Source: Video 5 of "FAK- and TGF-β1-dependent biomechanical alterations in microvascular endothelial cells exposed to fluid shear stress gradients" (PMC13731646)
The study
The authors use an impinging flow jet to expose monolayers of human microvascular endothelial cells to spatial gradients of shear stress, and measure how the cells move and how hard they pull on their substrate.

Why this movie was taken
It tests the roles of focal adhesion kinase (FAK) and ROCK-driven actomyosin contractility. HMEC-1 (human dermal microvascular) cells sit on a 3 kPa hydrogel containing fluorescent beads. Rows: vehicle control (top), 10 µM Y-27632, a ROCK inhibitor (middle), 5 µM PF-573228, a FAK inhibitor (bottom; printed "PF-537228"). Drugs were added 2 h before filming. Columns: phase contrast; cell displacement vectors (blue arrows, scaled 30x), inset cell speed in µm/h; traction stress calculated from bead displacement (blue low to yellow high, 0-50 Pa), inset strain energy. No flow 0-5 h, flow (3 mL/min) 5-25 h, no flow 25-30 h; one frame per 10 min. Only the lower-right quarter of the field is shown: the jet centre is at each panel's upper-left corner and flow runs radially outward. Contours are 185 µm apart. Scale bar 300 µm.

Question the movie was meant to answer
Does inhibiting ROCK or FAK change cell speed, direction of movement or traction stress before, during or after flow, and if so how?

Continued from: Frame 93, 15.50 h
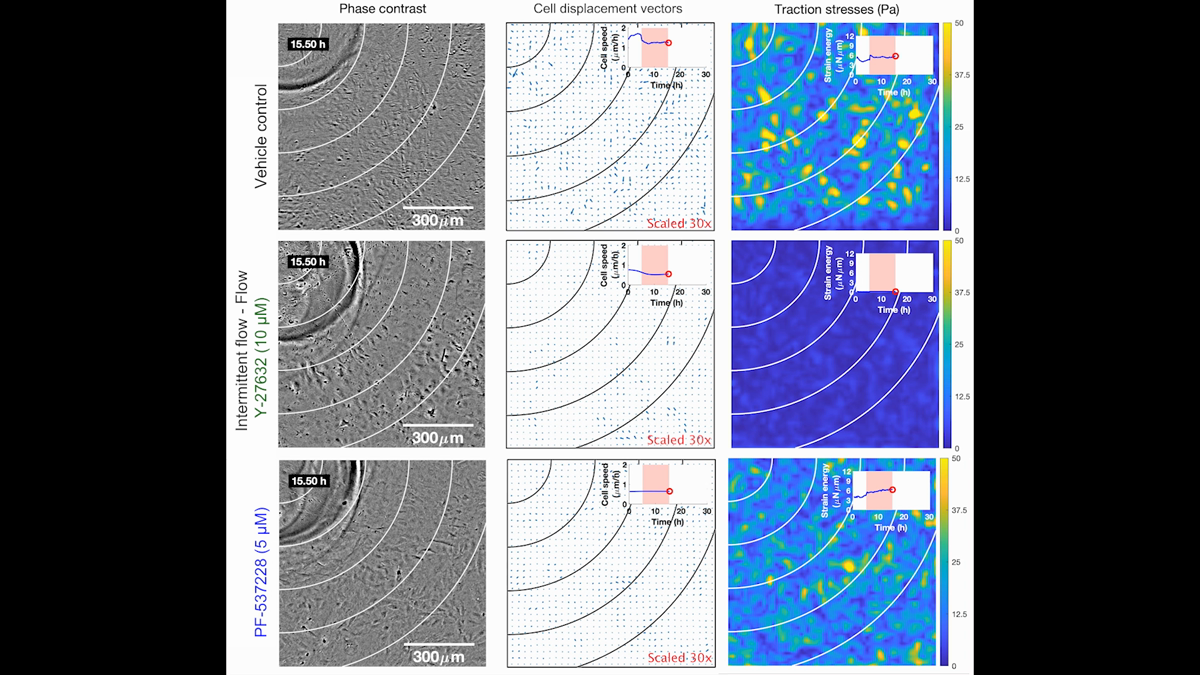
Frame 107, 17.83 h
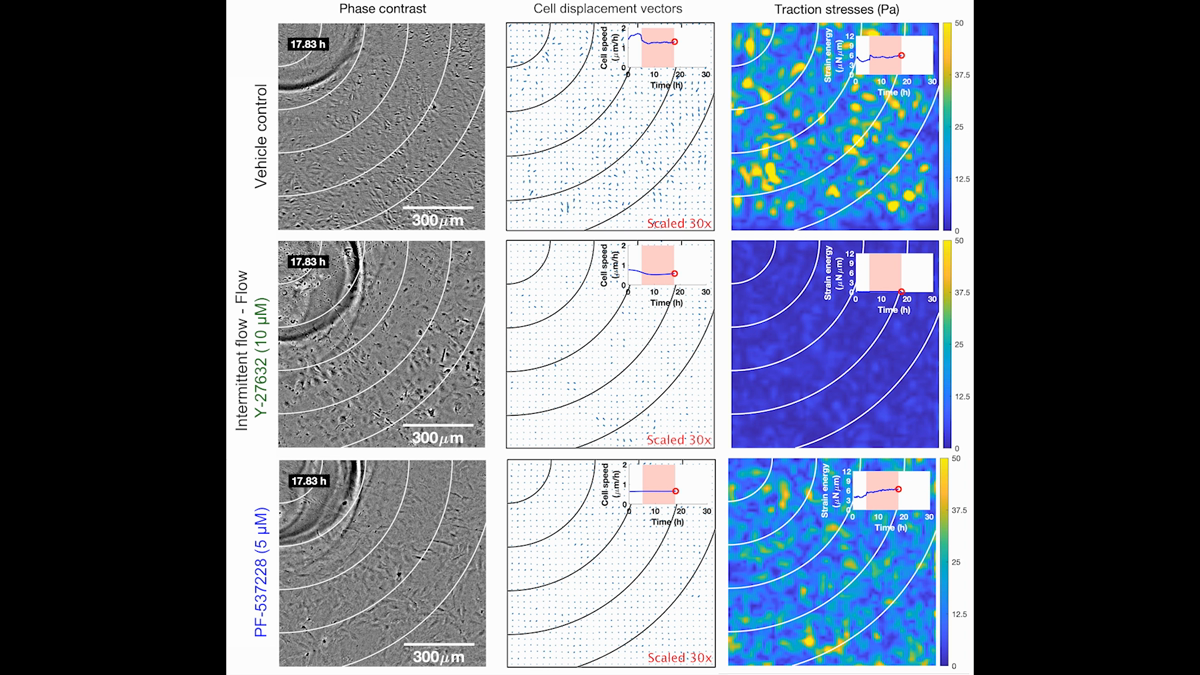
Control cells keep moving contractile load between adhesion groups under steady shear. A cluster between the third and fourth contours grows into a large patch near 50 Pa by about 16.7 h and remains strong at 17.83 h. A second group beyond the fifth contour strengthens by 16.33 h, then breaks into smaller sites, while the fourth-contour site stays loaded. Strain energy edges up only to about 5.7 and speed holds near 1.3 µm/h. The weak upstream lean of the far-travelling cells persists.

FAK-inhibited cells show that their adhesions can also unload. The site just inside the fourth contour lasts to about 17.5 h, then has largely faded by 17.83 h, as new patches appear farther out and nearer the jet. FAK inhibition therefore does not lock tension in place, which tempers the slow-release idea, though average turnover may still be slower. Strain energy creeps to about 6.4 at unchanged speed, and movement stays undirected. ROCK-inhibited cells stay nearly traction-free at about 0.55 µm/h while single cells work their way toward the jet, covering tens of micrometres over several hours.

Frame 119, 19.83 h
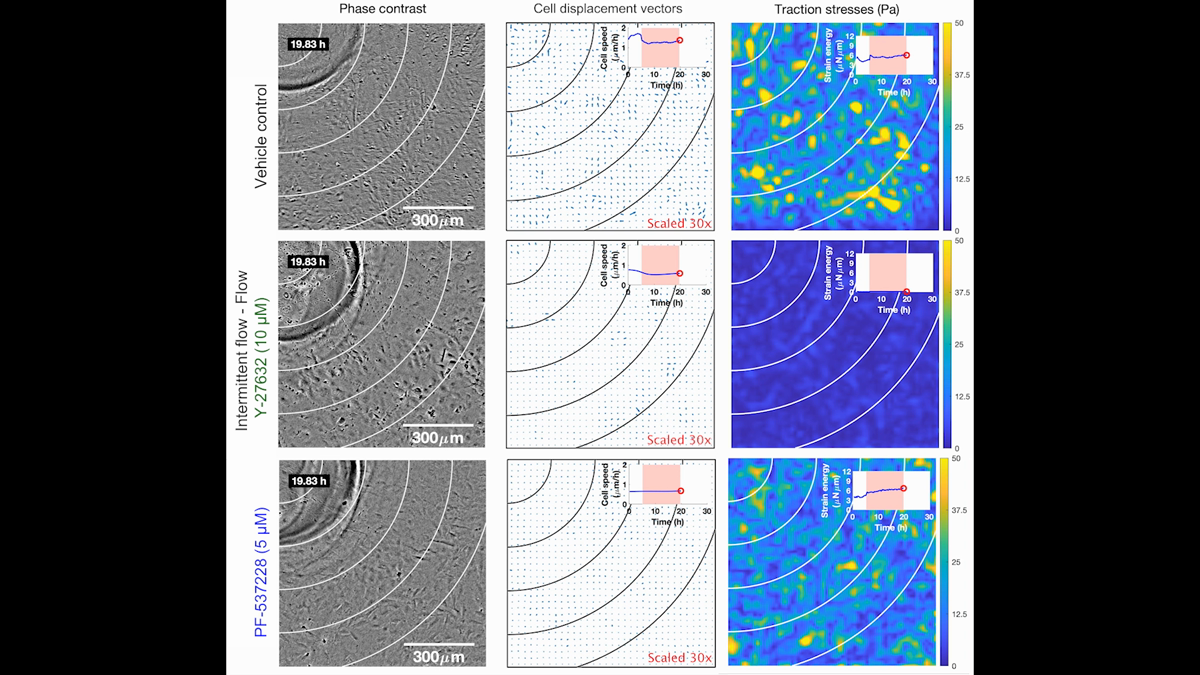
Control cells continue to shift contractile load through the sheet under steady flow. The large patch between the third and fourth contours stays strong to about 18.2 h, then breaks into smaller sites. From about 18.8 h, cells around and just beyond the fifth contour build an irregular strong band that persists through 19.83 h. At about 1.35 µm/h, cells cover less than 3 µm in this interval, so local actomyosin and adhesion turnover still fits best. Speed and strain energy (about 5.9) both creep upward, so stronger overall pull need not slow this layer further. Single displacement bursts have no shared direction, but net movement still leans slightly upstream.

FAK-inhibited cells also relocate traction: outer patches weaken as one near the first contour grows until about 19.5 h and then eases, while another strengthens between the third and fourth contours. Load therefore redistributes under the drug, at a strain energy of about 6.7, unchanged speed and no radial bias. ROCK-inhibited cells remain nearly traction-free near 0.6 µm/h, with about two thirds of the longer moves directed toward the jet.

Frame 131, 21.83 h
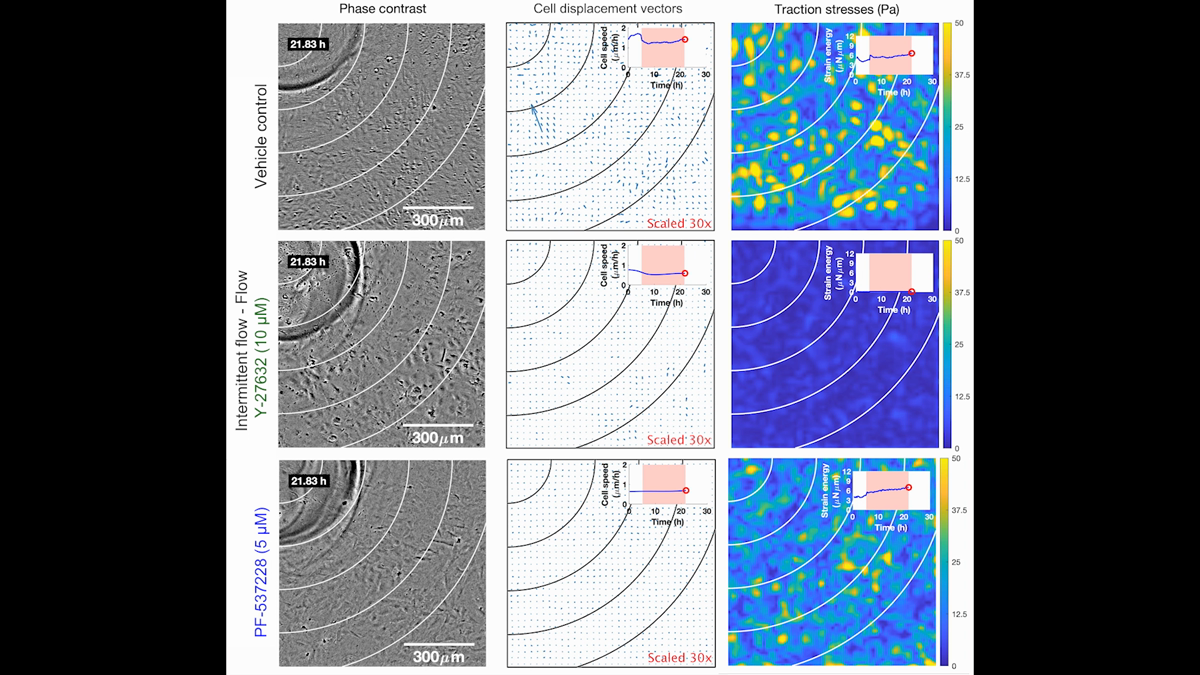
Control cells are raising their total pull slightly under continued shear, with strain energy edging from about 5.9 to 6.5 and speed to about 1.4 µm/h. The strong band near the fifth contour thins by about 20.2 h, re-forms as a curved band by 20.8 h, then breaks into compact sites by 21.83 h. Near the fourth contour, cells build another strong cluster by 21.2 h that stays loaded. Neighbouring adhesion groups may therefore share or reload tension repeatedly, probably through actomyosin and junctions.

One very long inward displacement appears in control at 21.83 h, and a similar one in the ROCK-inhibited layer at 21.5 h. Each implies roughly 20 µm/h, so a tracking error or drifting debris is more likely than a cell. The real upstream movement is much slower and shows only in net paths: control cells favour it modestly (36 to 26), ROCK-inhibited cells strongly (69 to 22).

FAK-inhibited cells reach a strain energy near 7 at unchanged speed and without direction. Their site between the third and fourth contours eases around 20.5 h, then strengthens again. ROCK-inhibited cells remain nearly traction-free at about 0.6 µm/h, so both their slight recovery of speed and their upstream drift occur without measurable recovery of pull.

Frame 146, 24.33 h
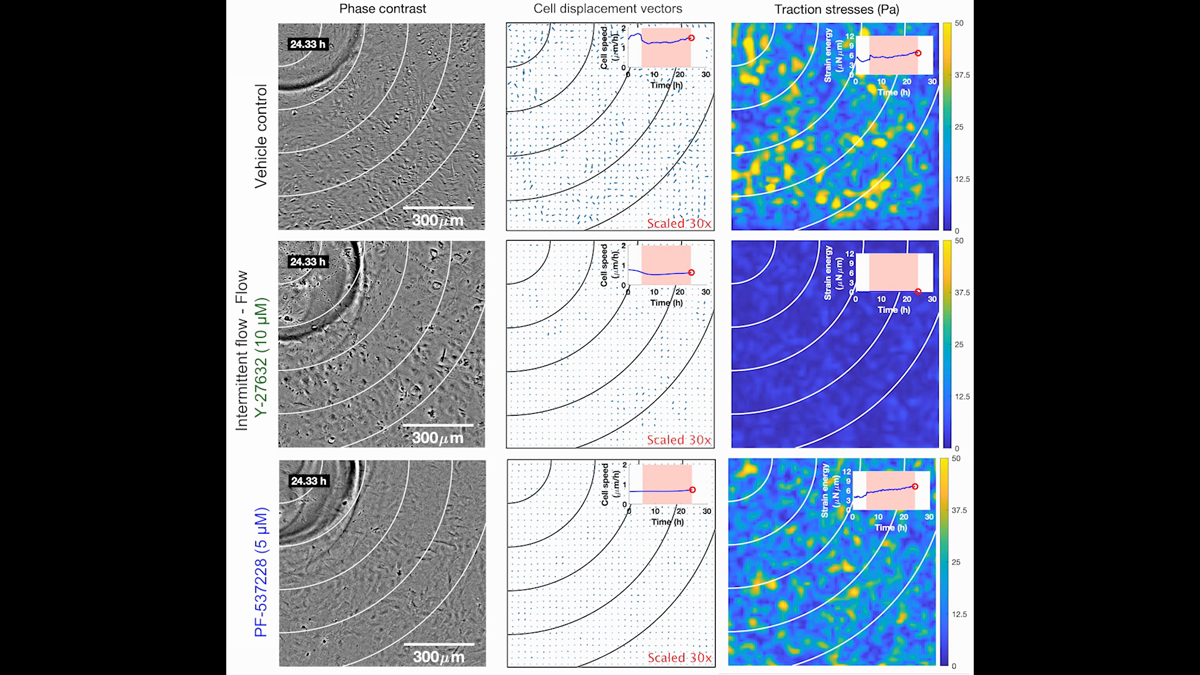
Control cells approach the end of flow with their contractile network still rearranging, their speed recovering further and their movement still biased against the flow. Near the fifth contour, separate strong traction sites join into an irregular arched band by 23.17 h, divide again by about 23.8 h and leave a shorter strong band at 24.33 h. The fourth-contour cluster branches around 23.5 h, then weakens. At roughly 1.5 µm/h, cells travel under 4 µm in this interval, so adhesions and actomyosin probably pass load between neighbouring sites. Strain energy touches about 7 near 23.3 h and settles back to about 6.7, so the recent rise in pull has paused. A displacement burst at 23.17 h does not persist, but among cells that travel far, nearly twice as many go inward as outward in the last hours of flow.

FAK-inhibited cells keep gaining strain energy, from about 7 to 7.4, while speed edges up to about 0.7 µm/h; their longer moves split evenly, so this layer still has no upstream bias. Whether its force gain depends on shear or is slow drift should become clearer once flow stops. ROCK-inhibited cells remain nearly traction-free near 0.6 µm/h, so prolonged shear has not bypassed the block on force, while their upstream bias stays the strongest of the three.

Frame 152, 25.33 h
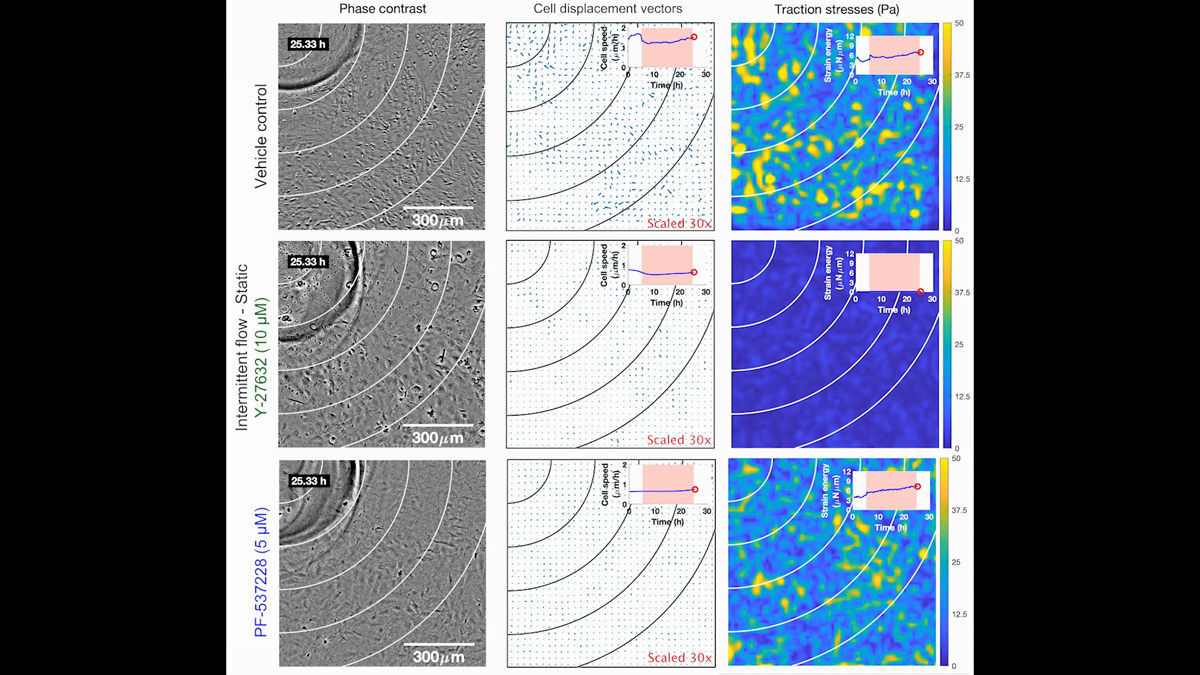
The control sheet has now lost its shear cue, yet its contractile state does not switch back. Flow stops at about 25.0 h, and 20 min later strain energy is still near 7 and speed about 1.55 µm/h. At flow onset, cells slowed within a similar time, so the response is not promptly reversible; reinforced adhesions and actomyosin probably relax more slowly. Strong traction gathers nearer the jet while the band by the fifth contour fragments, but this began before flow stopped. Displacements surge across the layer at 25.17 h, just when the image of all three layers shifts by about 1.5-2 µm, so the surge probably reflects a stage or focus change at the switch and not cell movement.

FAK-inhibited cells also retain strain energy near 7.4 at about 0.7 µm/h, while load gathers in a branching group near the fourth contour. This persistence cannot yet separate lasting shear response from drift. ROCK-inhibited cells remain nearly traction-free near 0.65 µm/h; the rounded bodies over them were already there in the last hour or more of flow, so they are not simply debris settling once flow stopped.

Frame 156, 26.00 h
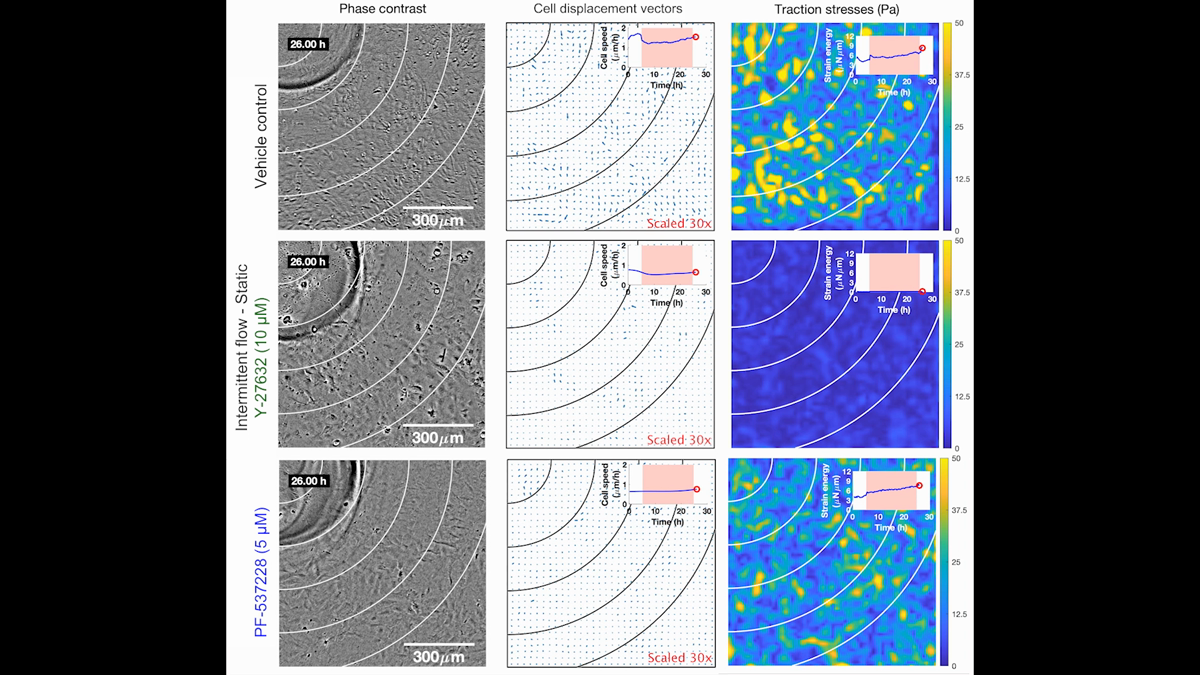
The control cells show a quick rise in force after shear is lost. Their strain energy goes from about 7 to 8.3 between 25.33 and 25.67 h, much faster than its drift under flow, and mean traction over the visible sheet rises about 9%. Strong traction thickens and joins in the mid-field, between about the third and fourth contours, while sites nearer the jet and some farther out fade. Speed stays near 1.55 µm/h, so actomyosin and adhesions are probably tightening without moving cells more. Flow onset also raised force, so cells may sense the change in shear. The image shift at the switch and a small rise of about 1 Pa in the barely contractile ROCK-inhibited layer at about 25.8 h, after a slight dip, mean a measurement offset could contribute.

FAK-inhibited cells show at most a small bump, from about 7.4 to 8.0 and back toward 7.7, at about 0.75 µm/h as load shifts between sites. The response to flow stopping may therefore depend on FAK more than the onset gain did.

The control layer's upstream lean is gone, with far-travelling cells now splitting evenly between inward and outward, as expected if shear supplied the direction. ROCK-inhibited cells still pull negligibly, and twice as many go inward as outward. Their burst at 25.67 h coincides with a bodily shift of the image of about 2 µm.

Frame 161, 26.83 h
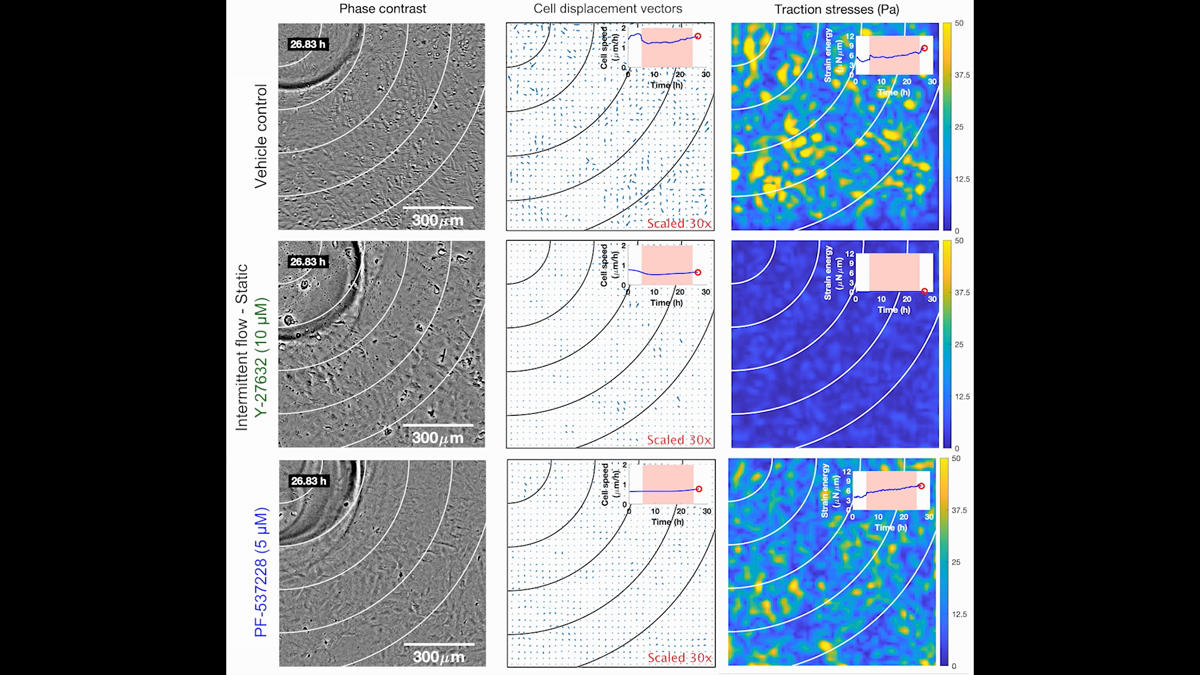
The control layer's recorded strain energy holds the level it gained after shear stopped, levelling off near 8.2, so the step was completed within about 40 min. In the visible quarter, however, mean traction eases back to about its late-flow value (near 20.5 Pa) by 26.8 h, so the lasting excess must lie elsewhere in the field or in sites above the 50 Pa display limit, or include an offset. The joined mid-field traction network partly divides into compact sites while patches nearer the jet and beyond the fourth contour strengthen, as adhesion groups reload. Speed stays near 1.55-1.6 µm/h, and displacement bursts come and go between time points without a lasting direction.

FAK-inhibited cells return from their small bump to a strain energy near 7.5, at about 0.78 µm/h. Their branching group near the fourth contour weakens while a neighbouring cluster between the third and fourth contours strengthens, so local loading continues. This fits FAK contributing to the flow-off response, though this layer's tension was already high. ROCK-inhibited cells still pull negligibly, near 0.65 µm/h, and keep a net lean toward the jet.

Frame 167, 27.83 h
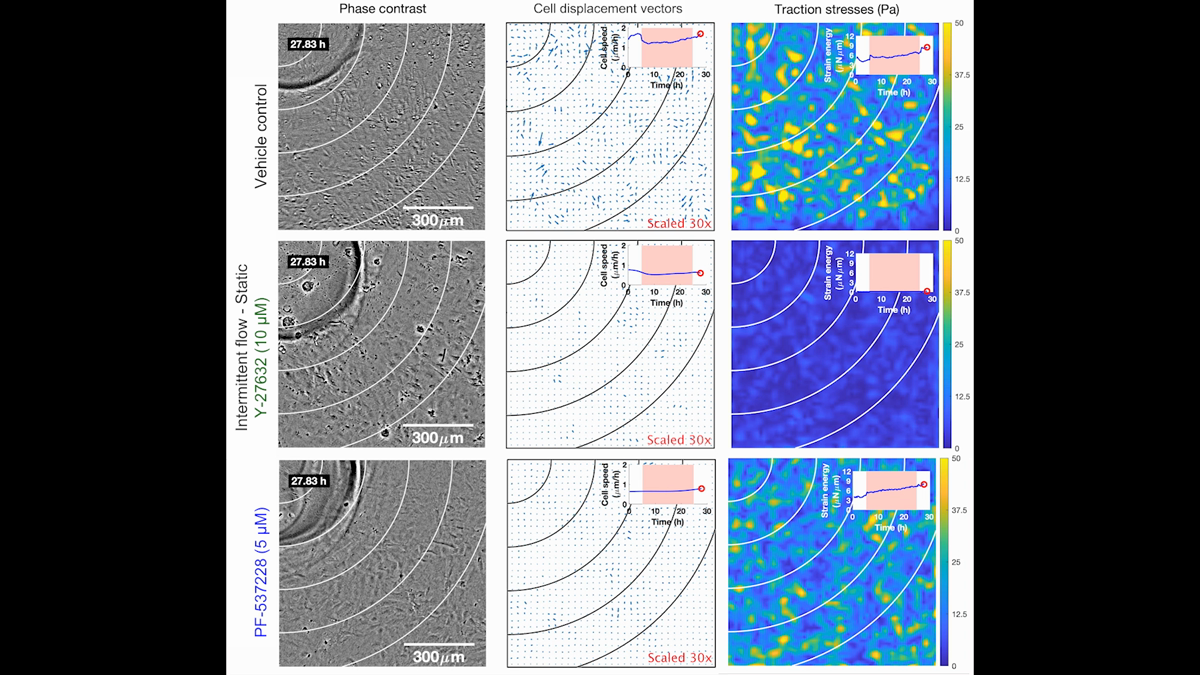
The control cells have regained their pre-flow speed without giving up their extra pull. Speed rises from about 1.6 to 1.7 µm/h while strain energy edges above 8, roughly twice the resting level before flow. This weakens the early suggestion that greater tension alone slows the sheet; adhesion turnover or cell-cell coupling may set speed instead. The recovery began under flow, so stopping shear cannot be its only cause. Traction sites between the third and fourth contours separate and regroup, as others strengthen beyond the fourth, and larger displacements appear in mixed directions.

FAK-inhibited cells continue their gradual climb, to a strain energy near 7.8 and about 0.8 µm/h. Because this outlasts flow by almost three hours, slow drift, waning inhibition or lasting shear effects fit better than ongoing shear. Their traction still turns over: one cluster between the third and fourth contours weakens while a neighbouring site strengthens, then fades by 27.83 h. ROCK-inhibited cells remain nearly traction-free near 0.6 µm/h.

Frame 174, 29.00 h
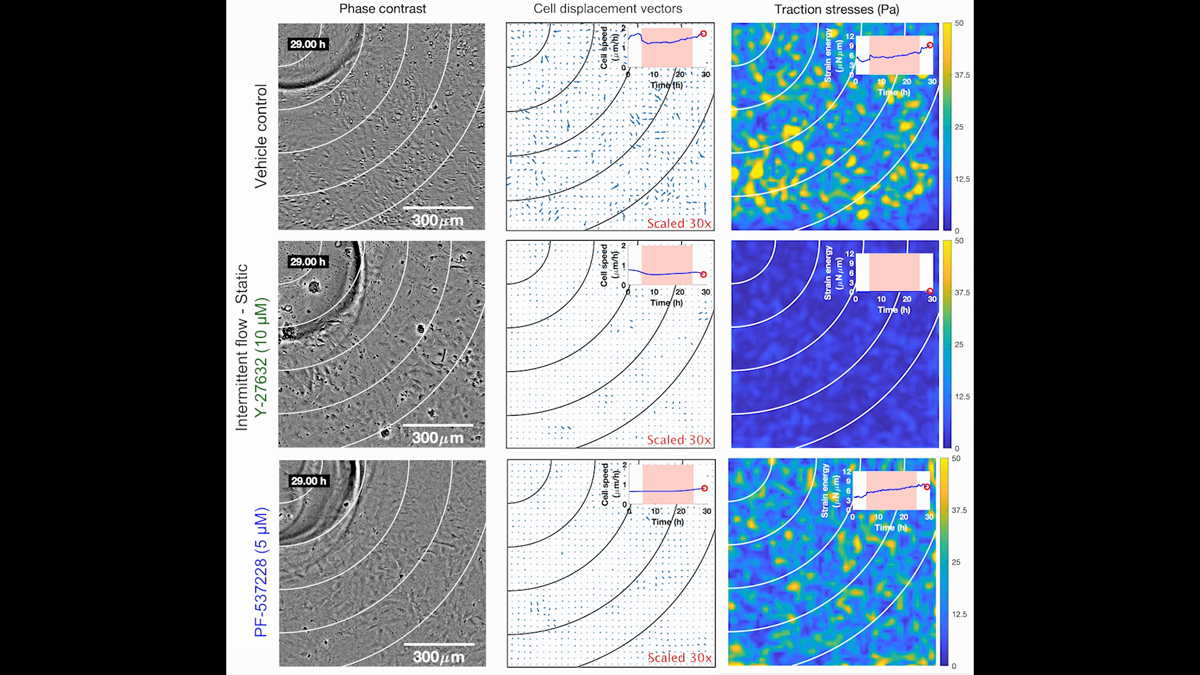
The control layer's recorded strain energy is still rising four hours after shear stopped, so the flow-off response has not begun to relax. It edges from about 8.5 to 9 while speed stays near 1.7 µm/h, again showing that stronger pull need not slow this sheet. In the quarter shown, mean traction is no higher than late in flow, so the added work must come mainly from outside it or from sites above the display limit. Strong traction persists between the third and fourth contours and builds near and beyond the fourth, while some sites between the fourth and fifth weaken, so adhesion groups still redistribute load. Larger displacements recur without a lasting radial bias.

FAK-inhibited cells stop climbing: strain energy drops from about 8 to 7.3 between 28.2 and 28.7 h and stays there, with speed still about 0.8 µm/h. This weakens steady drift or progressive waning of the inhibitor as explanations. The widening gap from control fits FAK supporting the flow-off response, though one layer per condition cannot prove it. Their traction still relocates, with a branching group forming between the third and fourth contours by 28.7 h. ROCK-inhibited cells remain nearly traction-free at 0.55-0.6 µm/h.

